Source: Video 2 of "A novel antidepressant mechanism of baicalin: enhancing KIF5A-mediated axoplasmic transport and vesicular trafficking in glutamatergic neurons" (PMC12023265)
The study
The authors test whether baicalin, a plant flavonoid with antidepressant-like effects, acts on axoplasmic transport, using chronically stressed mice and cultured HT22 mouse hippocampal neuronal cells exposed to the stress hormone corticosterone (CORT).

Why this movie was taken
It belongs to the live-imaging set that follows vesicles in HT22 cells. The groups are control, CORT (20 µM) and CORT plus baicalin (4 µM), treated for 24 h. Nothing in the frames or file says which group this is; by file order it may be CORT alone, but this is unsure. Cells were stained for 2 min with 4 µM FM1-43 (green), a dye that labels vesicle membranes, and filmed on an inverted fluorescence microscope with 455 nm excitation. Single panel, no labels, clock or scale bar. The paper speaks of vesicles along axons; the direction of the cell body is not marked. Imaging is described as continuous for 1 min; the figure legend says 30 s of video was sped up to 5 s. Many frames are repeats.

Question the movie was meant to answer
Do the labelled vesicles move along the cell process under this treatment, and if so, in which direction and how fast?

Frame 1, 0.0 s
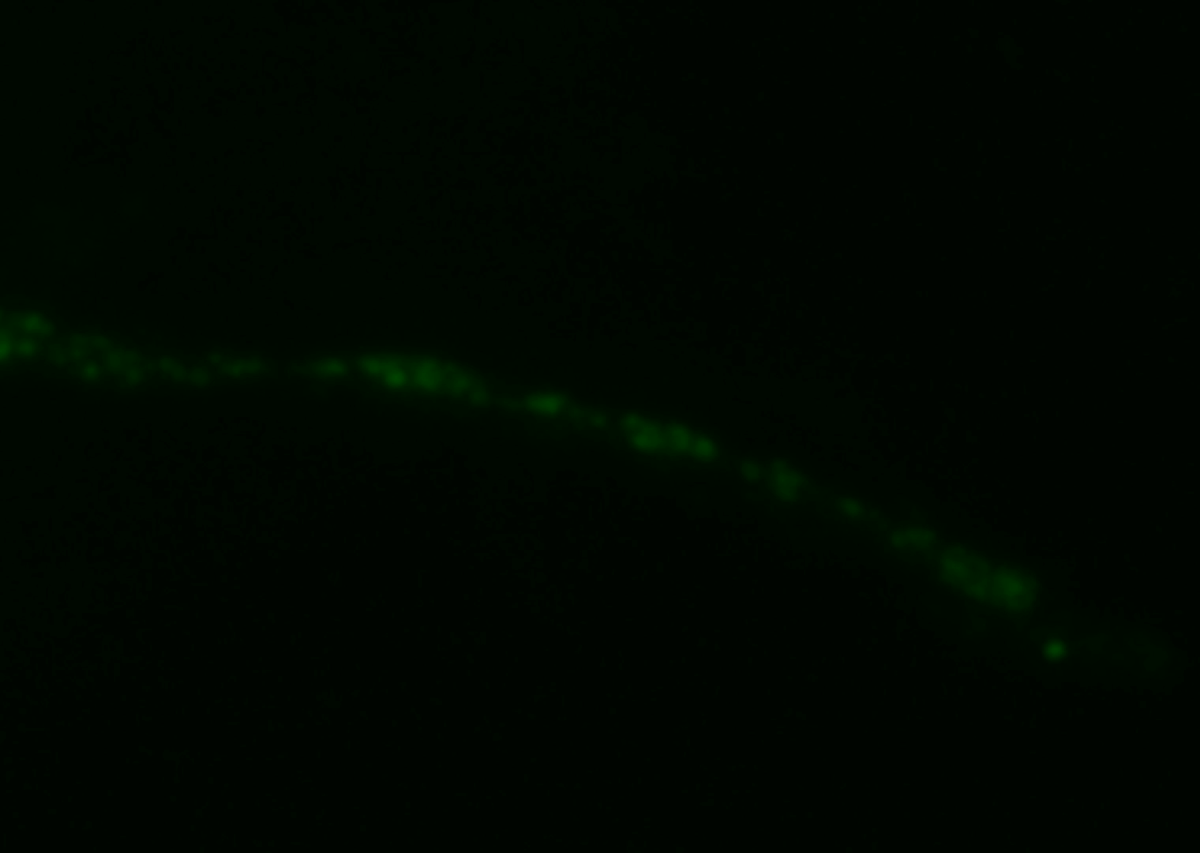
An HT22 hippocampal neuronal cell has extended a long, thin process, and the membrane organelles inside it carry FM1-43. The dye inserts into the outer plasma membrane and enters cells by endocytosis, so the bright puncta are probably endosomes and other endocytic vesicles, though the dye does not identify them. In neurons generally, such cargo travels on microtubules, with kinesins carrying it outward and dynein returning it to the cell body, in runs broken by pauses and reversals. Chronic corticosterone might disturb the motors, their ATP supply or the tracks, and the movie tests whether vesicles still move, which way and how fast. The treatment group is not certain.

At the start, the vesicles are spread unevenly. They crowd into several clusters, some filling slightly swollen stretches of the process, separated by narrow, dim segments holding few puncta. In the close-up, a packed group of blurred vesicles sits next to a thin, nearly empty neck, with another bright spot beyond it. A lone punctum lies past the last cluster, at the end with less label. Clustering could mean stalled cargo, but varicosities where organelles normally pause would look the same. One frame cannot separate these, and with the cell body unmarked, motion cannot yet be called anterograde or retrograde.

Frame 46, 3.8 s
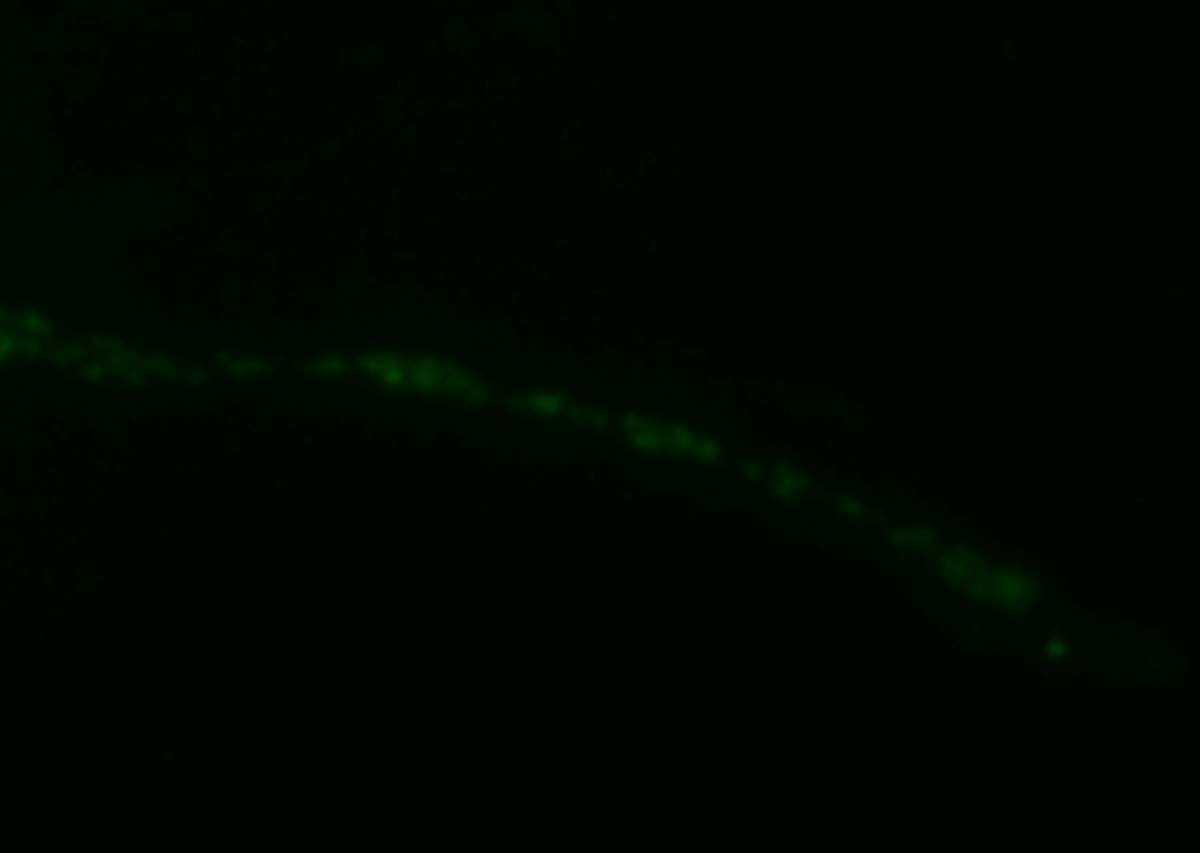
A few vesicles are moving slowly along the process, in both directions, while most stay parked. The traffic is confined to the crowded stretch near the end opposite the lone punctum. Two FM1-43 puncta slide along one edge there toward the lone-punctum end, the trailing one by roughly one and a half vesicle widths. In the same interval a punctum ahead of them creeps the other way by a little under one width, and one further along moves slightly toward the lone-punctum end. Because neighbours move in opposite senses, drift or stretching of the whole process cannot explain this. Opposing motors, probably kinesin and dynein on different cargoes, would.

Elsewhere the clusters, the sparse necks and the lone punctum keep their places. Signalling endosomes in other axons average nearly two micrometres per second (PMC4674899), but endosomes carrying RNA are mostly static or oscillating (PMC6333918), so parked organelles need not mean damage. With no scale or reliable clock, the motion has no speed in micrometres per second, and with the cell body unmarked neither direction can be named. The slight shared dimming is probably bleaching.

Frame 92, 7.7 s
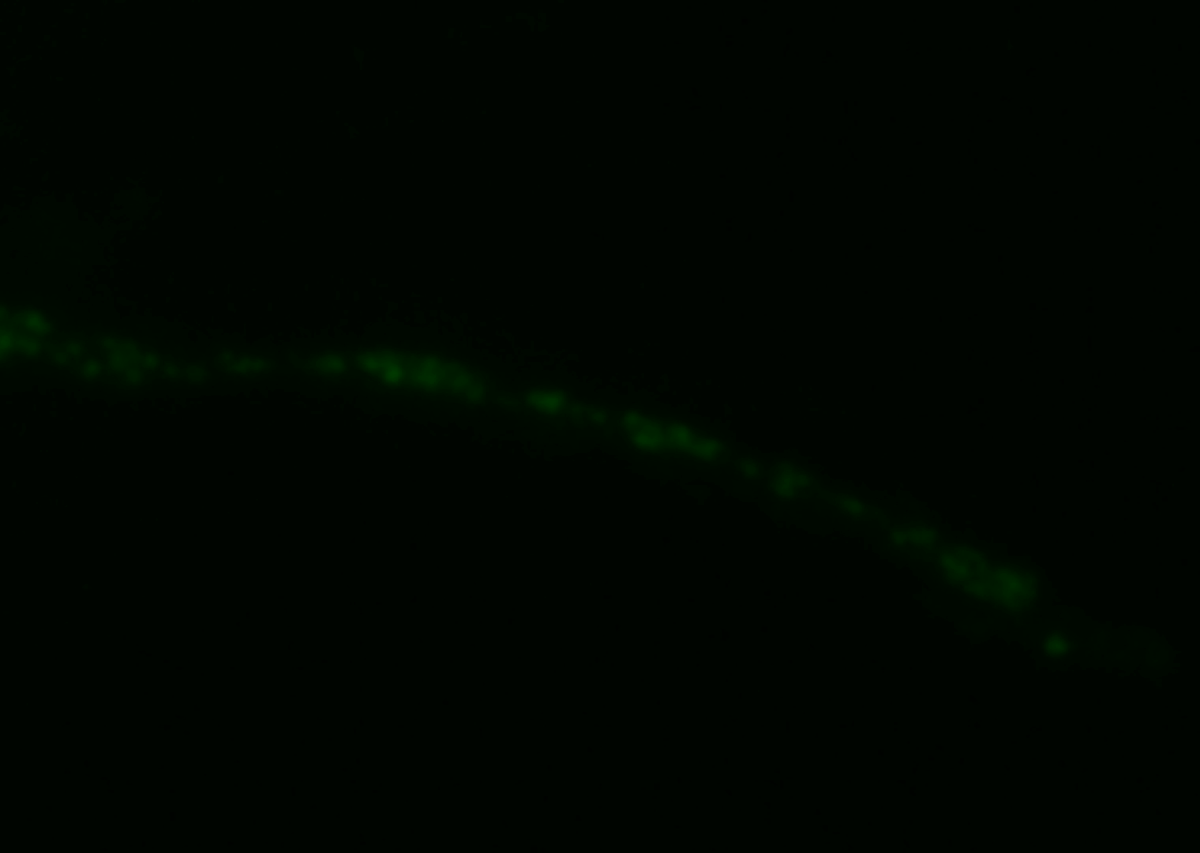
The same few vesicles keep moving toward each other in the crowded stretch, so this is sustained, slow transport rather than jiggling. The trailing FM1-43 punctum on the edge travels roughly another vesicle width and closes up on the group ahead, where its leader now blurs into neighbours. The punctum coming from the other side advances by about half a width more, leaving a wider gap behind it and joining the far side of the same group. The label therefore condenses into one clump between two thinner stretches.

Motion that keeps one direction over many successive images is hard to explain by free diffusion, which should wander back and forth. Motors pulling through a crowded space, or against a tether, would probably give such a slow advance. Other vesicles beside these tracks stay put, including a bright punctum just below the edge track, so the cargo differs in whether it is engaged. In the packed mid-process swelling the spots hold their arrangement, and no visible label crosses the nearly empty neck beside it. The next cluster along changes slightly at its edge. The lone punctum stays within a fraction of its width.

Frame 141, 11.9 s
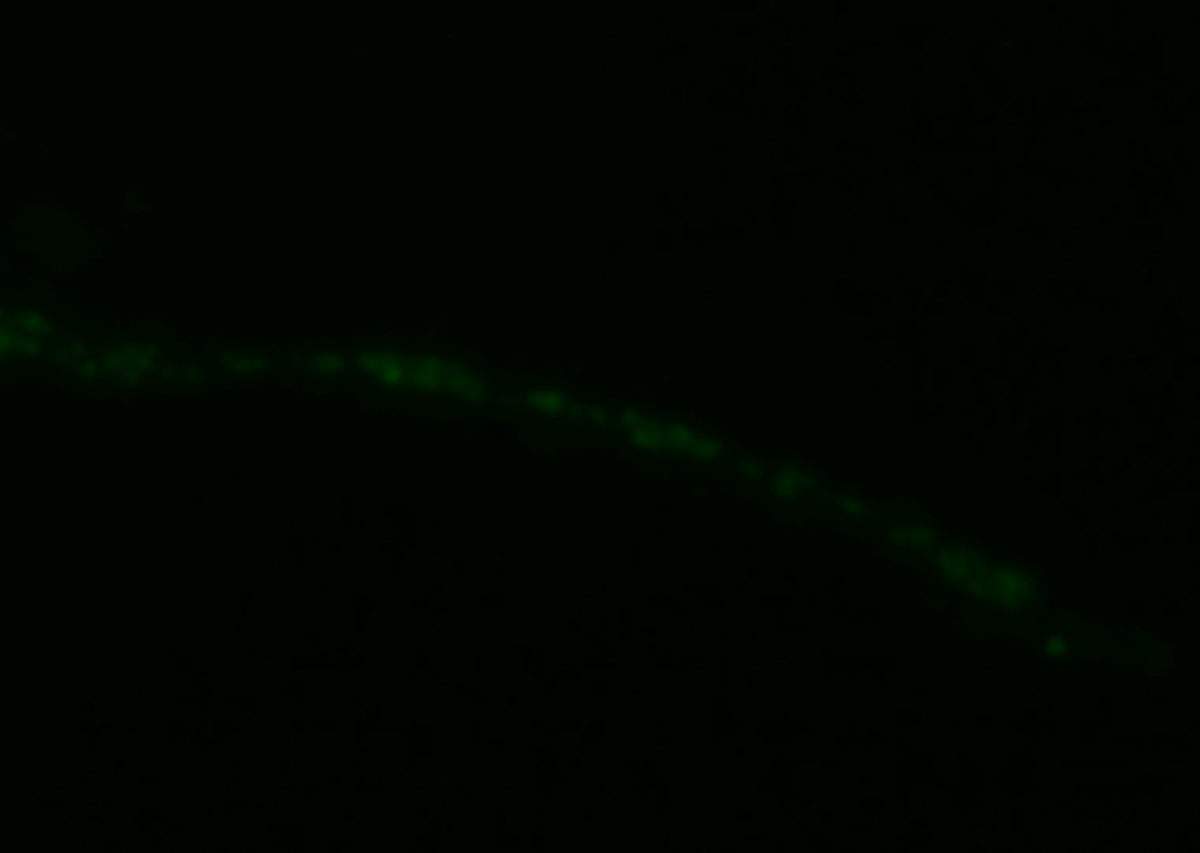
Vesicles moving in opposite directions now pass each other inside the crowded stretch near the end opposite the lone punctum. A punctum on the edge emerges from the clump on its lone-punctum side, travelling nearly two vesicle widths, while the punctum coming the other way slips alongside it and goes deeper into the group. The trailing edge punctum follows by about another one and a half widths. Passing side by side implies that the process is wide enough there for separate paths, probably different microtubules, and that neither cargo blocks the other. The leader blurred with its neighbours earlier, so the emerging punctum may be it or one it joined.

The movement stays local. No visible punctum leaves this stretch for the next swelling, and the mid-process swelling, the sparse necks and the lone punctum keep their places. Within one process some organelles are thus being carried while most are parked, which argues against a complete failure of motors, tracks or ATP. It does not exclude partial impairment by corticosterone. Shared fading continues, as expected from bleaching.

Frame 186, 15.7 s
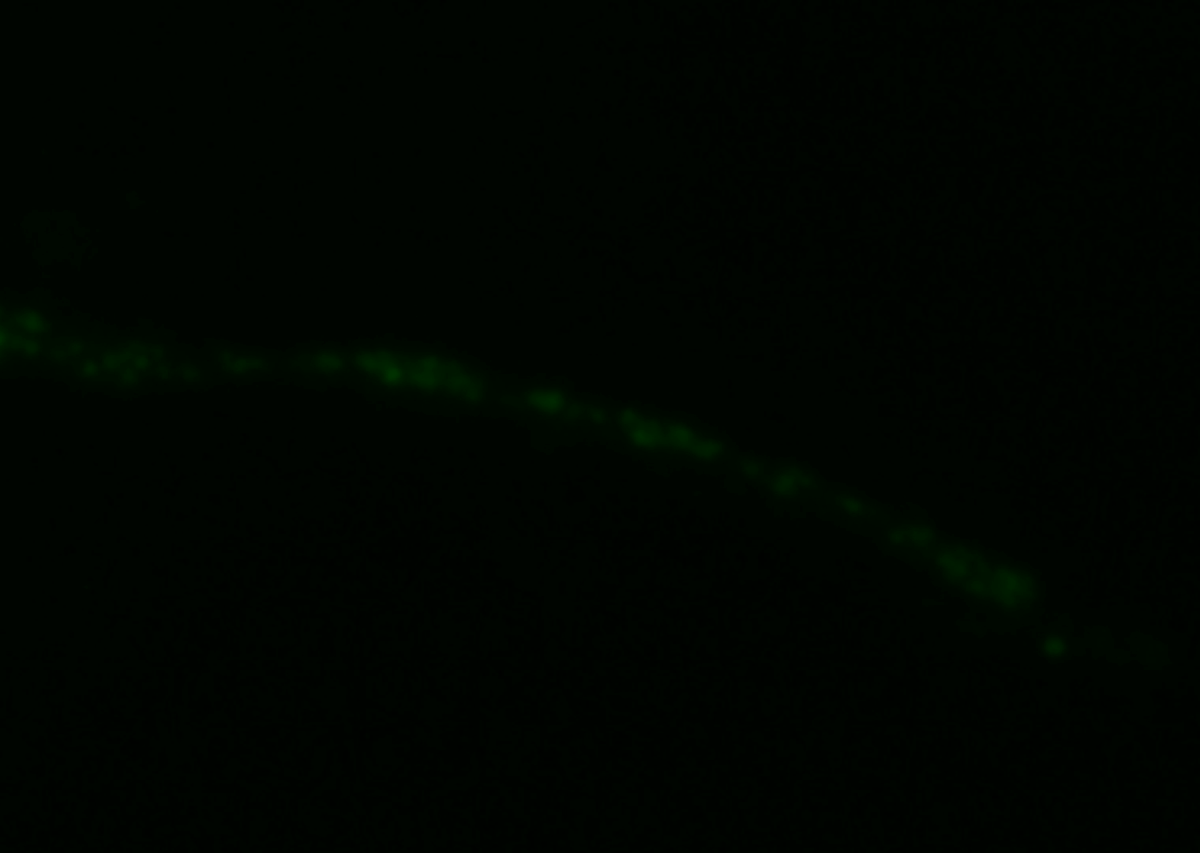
The moving vesicles come to rest. The punctum heading away from the lone-punctum end stops in the crowded stretch by about 14 s, nearly two vesicle widths from where it began, and the one that emerged on the edge parks just past the clump at about the same time. The trailing edge punctum travels slightly further, then merges with the group and can no longer be followed. Opposing traffic thus ends with vesicles held in or beside one crowd, as expected if they dock, lose motor engagement or run into packed neighbours.

A dimmer punctum beyond the clump has also crept by about a vesicle width toward it, so the stretch is not completely still. Elsewhere the mid-process swelling, its empty neck and the lone punctum hold their places. The label keeps fading in all clusters. FM1-43 can leave when vesicles fuse with the plasma membrane, but that should extinguish puncta one by one, so bleaching remains likelier. Stopping after a short trip fits impaired transport, and also an ordinary pause in a varicosity.

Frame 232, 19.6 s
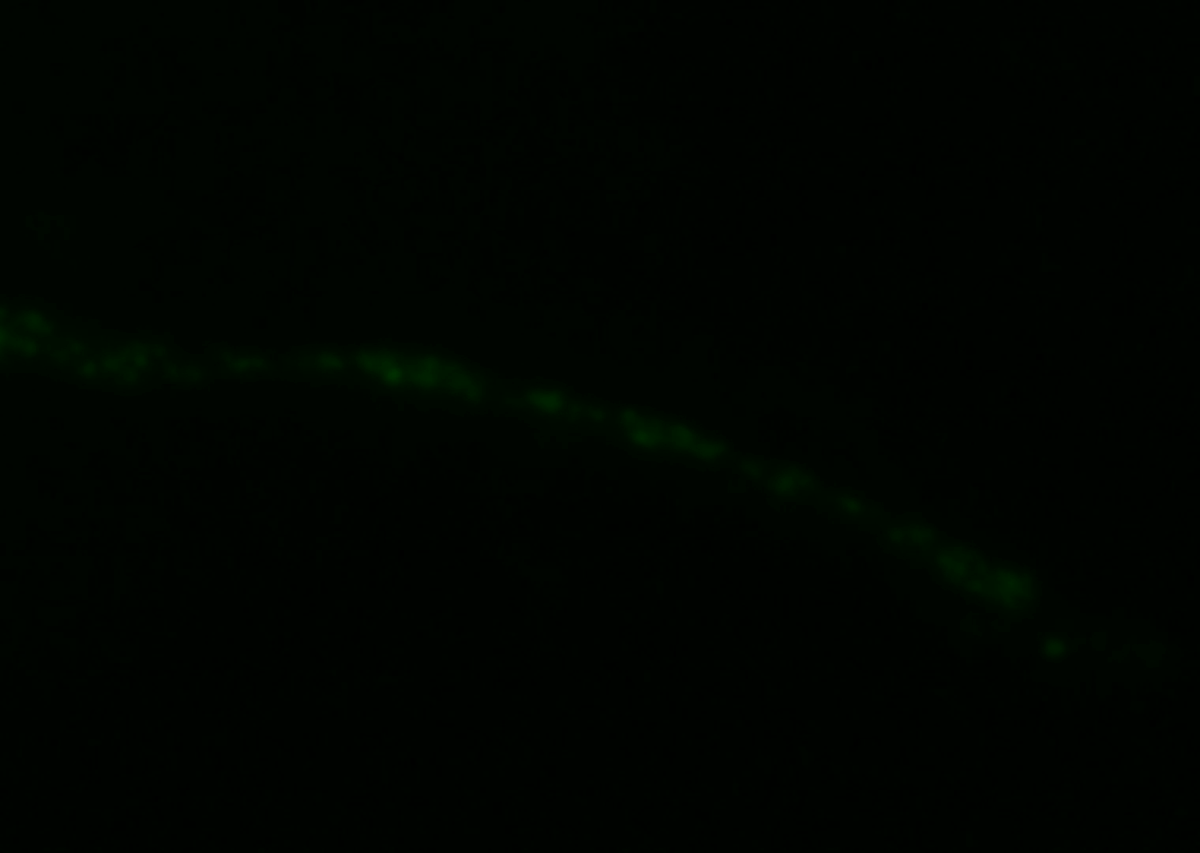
Most vesicles are now parked, and the puncta that moved earlier hold their final places in the crowded stretch. One dim FM1-43 punctum beyond them is an exception: after creeping toward the clump, it reverses and moves back by roughly one vesicle width between about 17 and 19 s. A reversal after a slow advance could reflect opposing motors on the same organelle, recoil from a tether, or contact with the crowd. The punctum is faint and briefly elongated as it turns, so the cause is unsure.

The mid-process swelling keeps its order and nothing visible crosses its sparse neck, while the next cluster is slowly drawn out at the edge facing the lone punctum. The lone punctum only wavers by a fraction of its width. Some puncta may be dye held in plasma membrane, which after two minutes of staining may not all be internalised; the organelles that travelled were more probably inside, where motors can reach them. The immobile majority could be either. Only matched control movies could tie their stillness to corticosterone.

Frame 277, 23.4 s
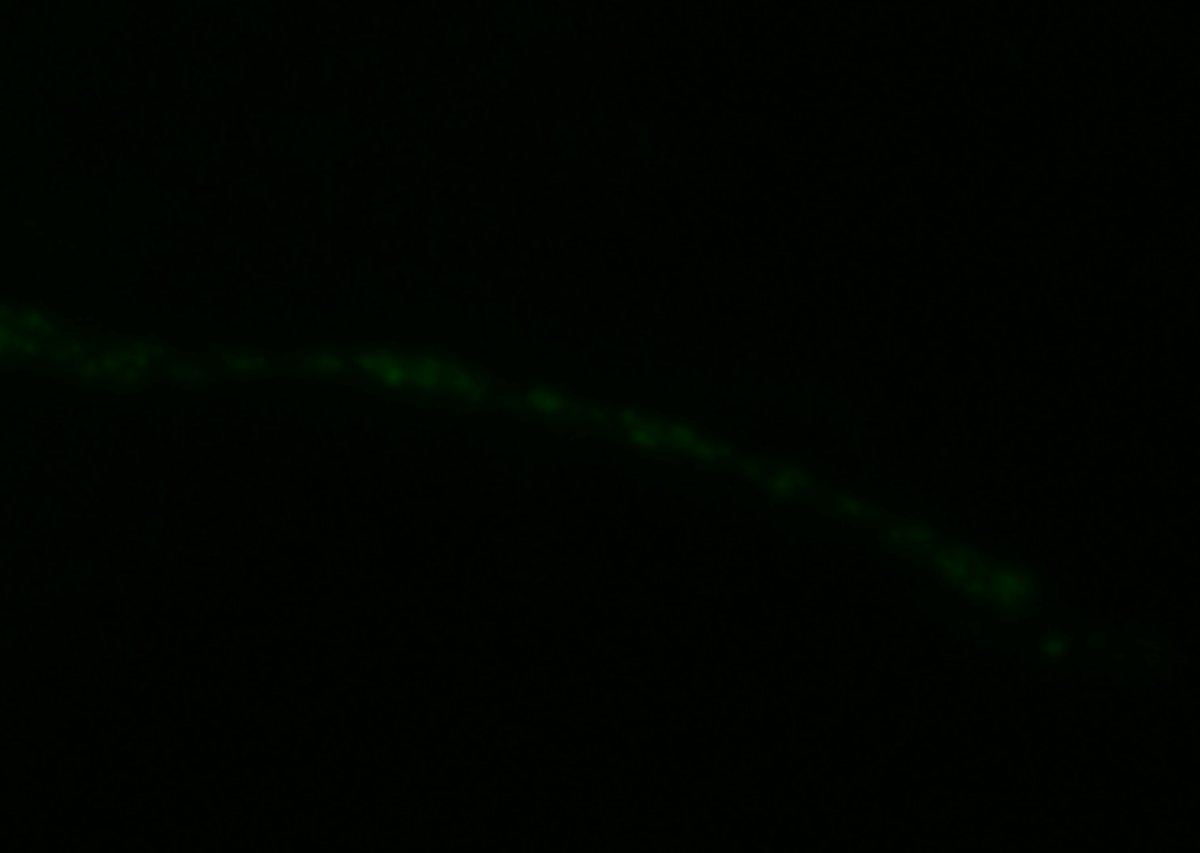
A small vesicle separates from the mid-process cluster that lies past the sparse neck and the single bright spot. The edge of this cluster facing the lone punctum had been lengthening slowly, and by about 22 s a dim FM1-43 punctum stands out from it by between one and two vesicle widths, at the mouth of the next narrow segment. It was probably pulled out of the cluster by a motor, although a long organelle tilting into view or dividing would look similar.

The other vesicles stay parked. In the crowded stretch where traffic ran earlier, the puncta keep the same neighbours, and the lone punctum does not travel. New images keep arriving about every half second of video, so this is real stillness and not simply repeated frames.

The process keeps its course and its pattern of swellings and necks, with no new beading, breakage or retraction, so loss of movement does not come with visible degeneration. Subtler microtubule damage, low ATP or inactive motors could leave its shape intact, as could ordinary anchoring.

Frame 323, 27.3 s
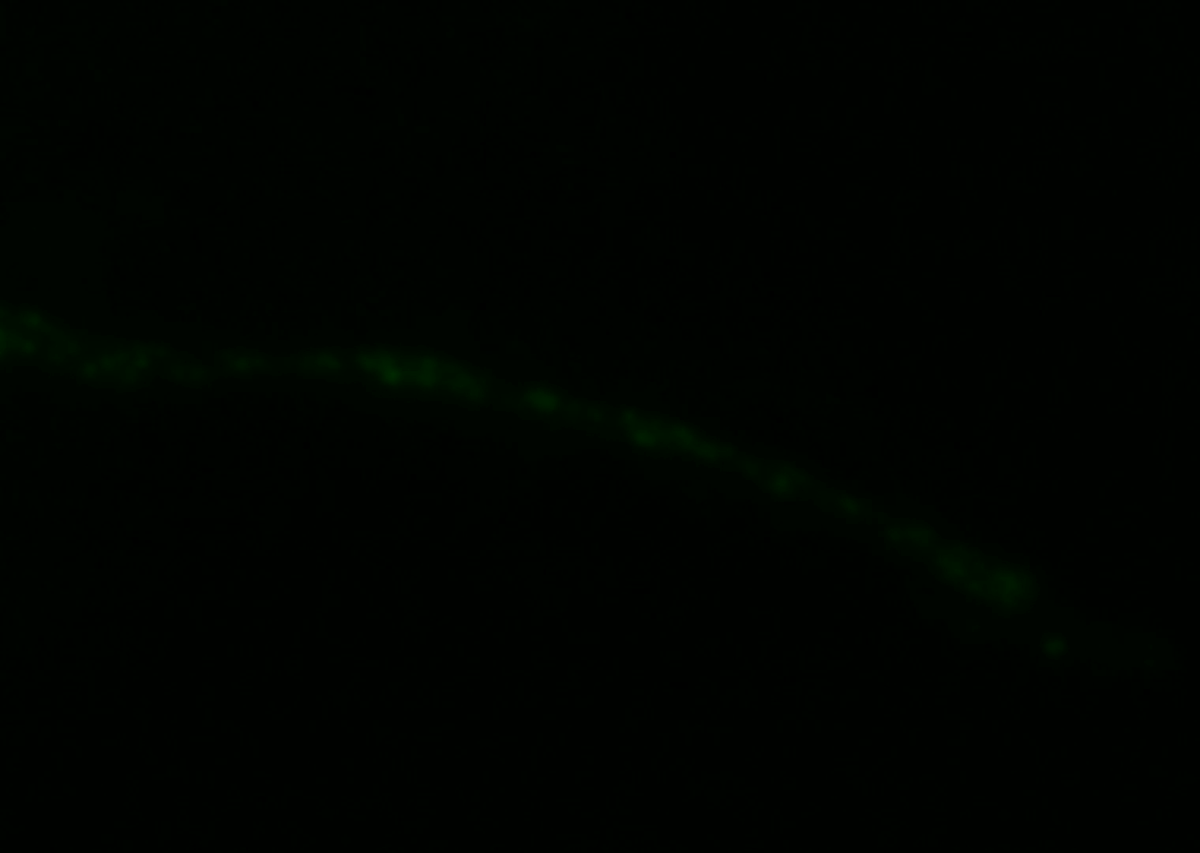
The small vesicle that left the mid-process cluster edges a little further toward the lone punctum and then nearly stops, sitting in the narrow segment beyond the cluster. This neck therefore looks more filled than before, while the sparse neck beside the packed mid-process swelling does not. The rest remain parked: the packed swelling and the single spot beyond its sparse neck keep their spacing, and the crowded stretch and the lone punctum do not move.

Strong excitation of membrane dyes can itself damage cells and stop transport. Here the clearest movement came early and ended as the exposure went on, so light damage or fading of visible cargo could contribute to the later stillness, and corticosterone alone would not explain why motion stopped partway. Ordinary pausing remains possible. Dimming affects the whole process but is strongest in the lone punctum. Bleaching probably accounts for most of it, with a change in focus or some dye loss possible there. As the label nears background, the late frames say less about faint carriers.

